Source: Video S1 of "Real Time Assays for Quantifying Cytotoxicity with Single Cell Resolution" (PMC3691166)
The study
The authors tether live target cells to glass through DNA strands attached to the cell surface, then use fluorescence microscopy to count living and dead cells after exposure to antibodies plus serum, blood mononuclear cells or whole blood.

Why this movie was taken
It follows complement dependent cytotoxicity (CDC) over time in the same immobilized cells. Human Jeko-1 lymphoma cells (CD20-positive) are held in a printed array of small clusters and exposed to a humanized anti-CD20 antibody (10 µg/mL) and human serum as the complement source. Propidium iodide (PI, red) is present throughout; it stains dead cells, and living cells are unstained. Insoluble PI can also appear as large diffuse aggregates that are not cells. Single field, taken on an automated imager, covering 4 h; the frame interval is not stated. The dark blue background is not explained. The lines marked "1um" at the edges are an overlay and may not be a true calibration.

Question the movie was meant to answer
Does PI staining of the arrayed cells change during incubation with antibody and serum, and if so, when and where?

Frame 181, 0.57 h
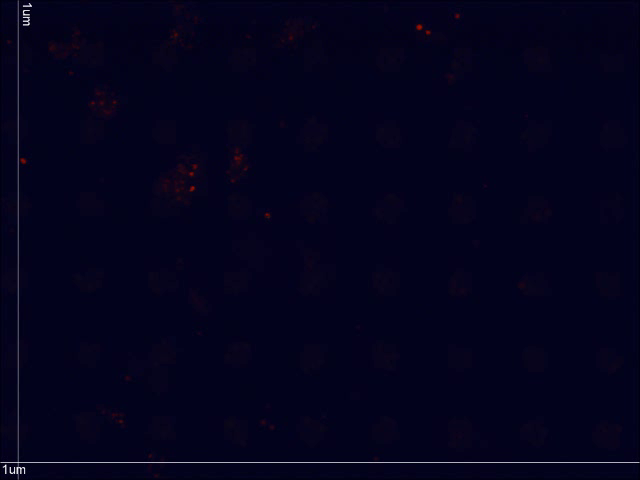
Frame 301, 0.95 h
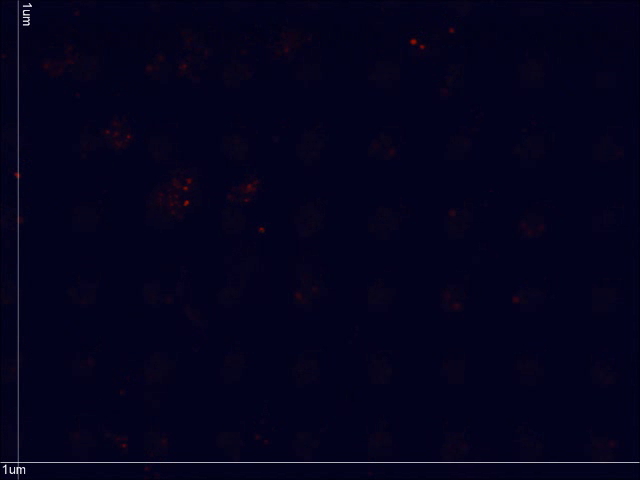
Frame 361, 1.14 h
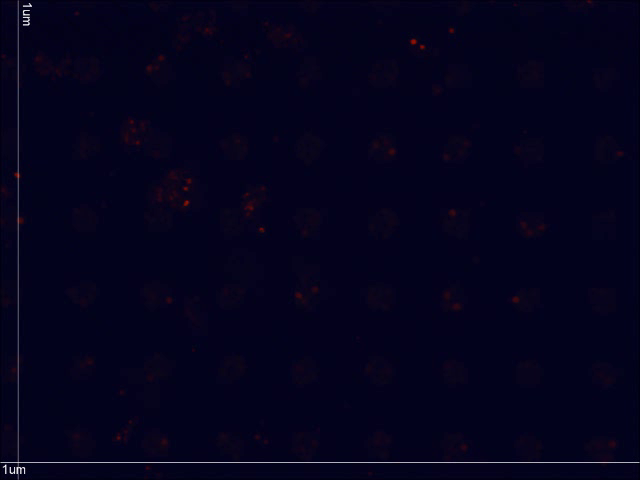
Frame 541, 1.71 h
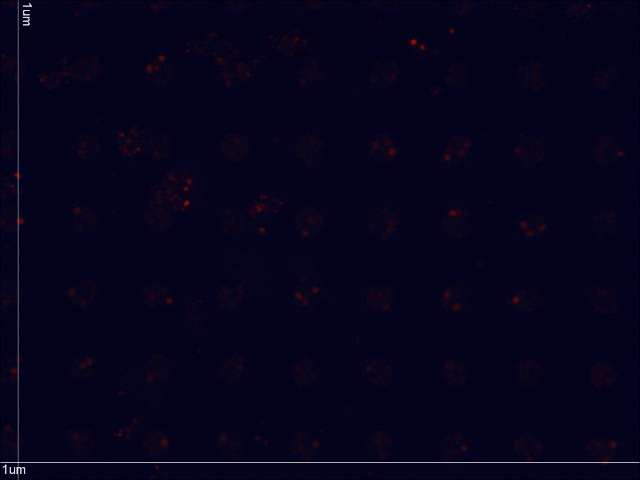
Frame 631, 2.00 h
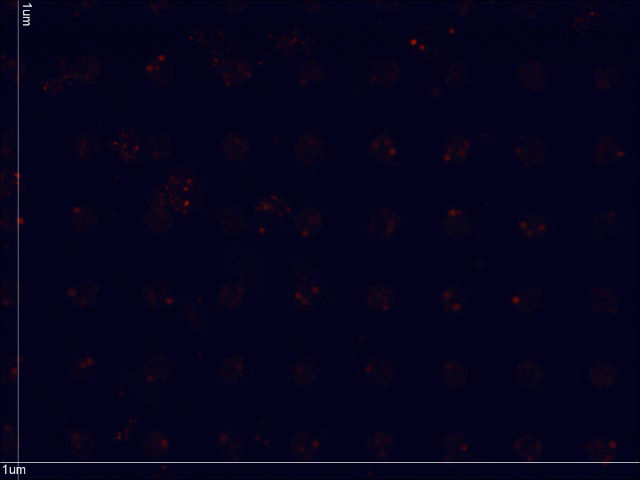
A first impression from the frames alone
The first cells to lyse lie mostly at the rim of their cluster, and interior cells stain later. Seen: most of the earliest bright PI-positive cells sit at, or slightly outside, the cluster edge, while the interior shows only haze until about 2.3 to 2.9 h. This spatial order was not described in the notes, which treated onset as scattered. Inference: rim cells may expose more membrane to antibody and serum, whereas interior cells are shielded by neighbours. Rim cells could also be damaged during tethering or washing. If shielding is real, packing of the array would bias cytotoxicity kinetics. Caution: in clusters of roughly 6 to 10 cells most cells are on the rim by geometry, so chance must be excluded.

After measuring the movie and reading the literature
No general sign that cluster-edge cells die first
The first cells to take up the death dye are nearly all at the edge of their small clusters, but so are 206 of the 244 stained cells, and once that is allowed for edge cells do not die earlier overall, although the very first tenth may sit slightly apart from their neighbours.

Tests that could not be run come first. Living cells are invisible in this movie, so "rim" and "interior" are defined among stained cells only; there is no antibody or complement image of these cells, and no second movie.

The reader saw the first PI-positive lymphoma cells at the rims of their clusters and proposed that neighbours shield interior cells. The six named cells are real: all lie at the rim, turn on at about 0.6-1.1 h, and are the earliest in their clusters. They do not show a general rule.

The file contains 22 distinct images, each repeated. I registered them, located the stained cells in the late images, and fitted each cell's brightness over time with haze and neighbours included. Of 28 early peaks at image 6, only one lacked a late counterpart.

In 38 clusters free of PI aggregates, 206 of 244 cells are at the rim. The first cell was there in 33.0 of 38 clusters; chance gives 32.6. By 2.29 h, 70 of 206 rim cells (34%) and 14 of 38 interior cells (37%) had stained. None of 32 permutation tests linked onset to position. An artificial interior delay of two images was found in 78% of trials, but a one-image delay in only 28%, so a delay near 0.2 h could be missed. A bootstrap suggested rim cells are later, but permutation did not (p=0.11), so I claim no difference. Identical synthetic spots were recovered equally at rim and interior.

Some measurements go against a purely geometric reading. The 23 cells staining by image 6 lie farther out than expected by two of three centre estimates (p=0.016 and 0.002; haze centre p=0.12). Corrected for all cutoffs and measures, the bias gives p=0.028 and 0.006 with two onset measures, but 0.13 and 0.23 when the bottom row, cut by the field edge, is left out. It has gone by image 10. Loosely attached or pre-damaged cells could explain it; this is untested.

The paper plots only total death over time, and none of its six figures compares rim with interior. Antibody was pre-bound for an hour on ice before serum was added. Outer-layer complement attack is known in 3D spheroids (PMC9210731; PMC2228228). In these flat clusters, geometry explains the rim-first impression; a small bias in the first tenth of cells remains possible.

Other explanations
1. Shielding of interior cells, making them lyse later throughout (about 5%): predicts later interior onset; measured interior onset is equal or nominally earlier. Fig 3b shows antibody on cells of small clusters, but with fewer cells per cluster. 
2. Interior cells hidden by haze (about 5%): spike-ins recovered equally and haze similar (8.3 vs 8.0 grey levels); compression not modelled, so not fully excluded for faint early cells. 
3. A small subset of peripheral, loosely attached or pre-damaged cells, or debris, stains first (about 25%, can coexist with geometry): earliest cells farther out and farther from neighbours (mean distance to two nearest 10.5 vs 9.9 px, image 7 or earlier, p=0.005; corrected values). Against: haze-centre distance not significant, effect gone by the earliest quarter, lost without the bottom row. Cause untested. 
4. Local propagation between neighbours: neighbour onset differences 4.91 vs 5.39 images expected, p=0.024, one uncorrected test; crosstalk between touching cells could give it.

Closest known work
PMC9210731 (opened, keyword passages): rituximab CDC of B-lymphoma spheroids; apoptosis and necrosis strongest in outer layers, though for IgG1 the PI signal was higher towards the core. Same mechanism, but 3D spheroids at endpoint. 
PMC2228228 (opened, keyword passages): ovarian teratocarcinoma spheroids of 100-150 µm; antibody, C3 and C5b-9 only on the outer layers, killing poor. Same shielding idea, different cells and scale. 
PMC3691166 (source, opened): this movie, no spatial analysis. 
Left as new: nothing established; only the unproven off-centre position of the first tenth of cells in flat few-cell clusters.

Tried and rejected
Rim by hull, and by radius from fitted lattice (residual ~1.9 px), cell centroid and pre-staining haze centre; neighbour count and distance; onset by fitted amplitude at several thresholds, local contrast, and half of own final signal; clean, all, and no-bottom-row cluster sets. None shows rim-first order over the whole movie. The earliest-cell bias was not rejected outright: it passes correction in two sets and fails in one. Cluster size versus mean onset: rho 0.29, p=0.08, not pursued.

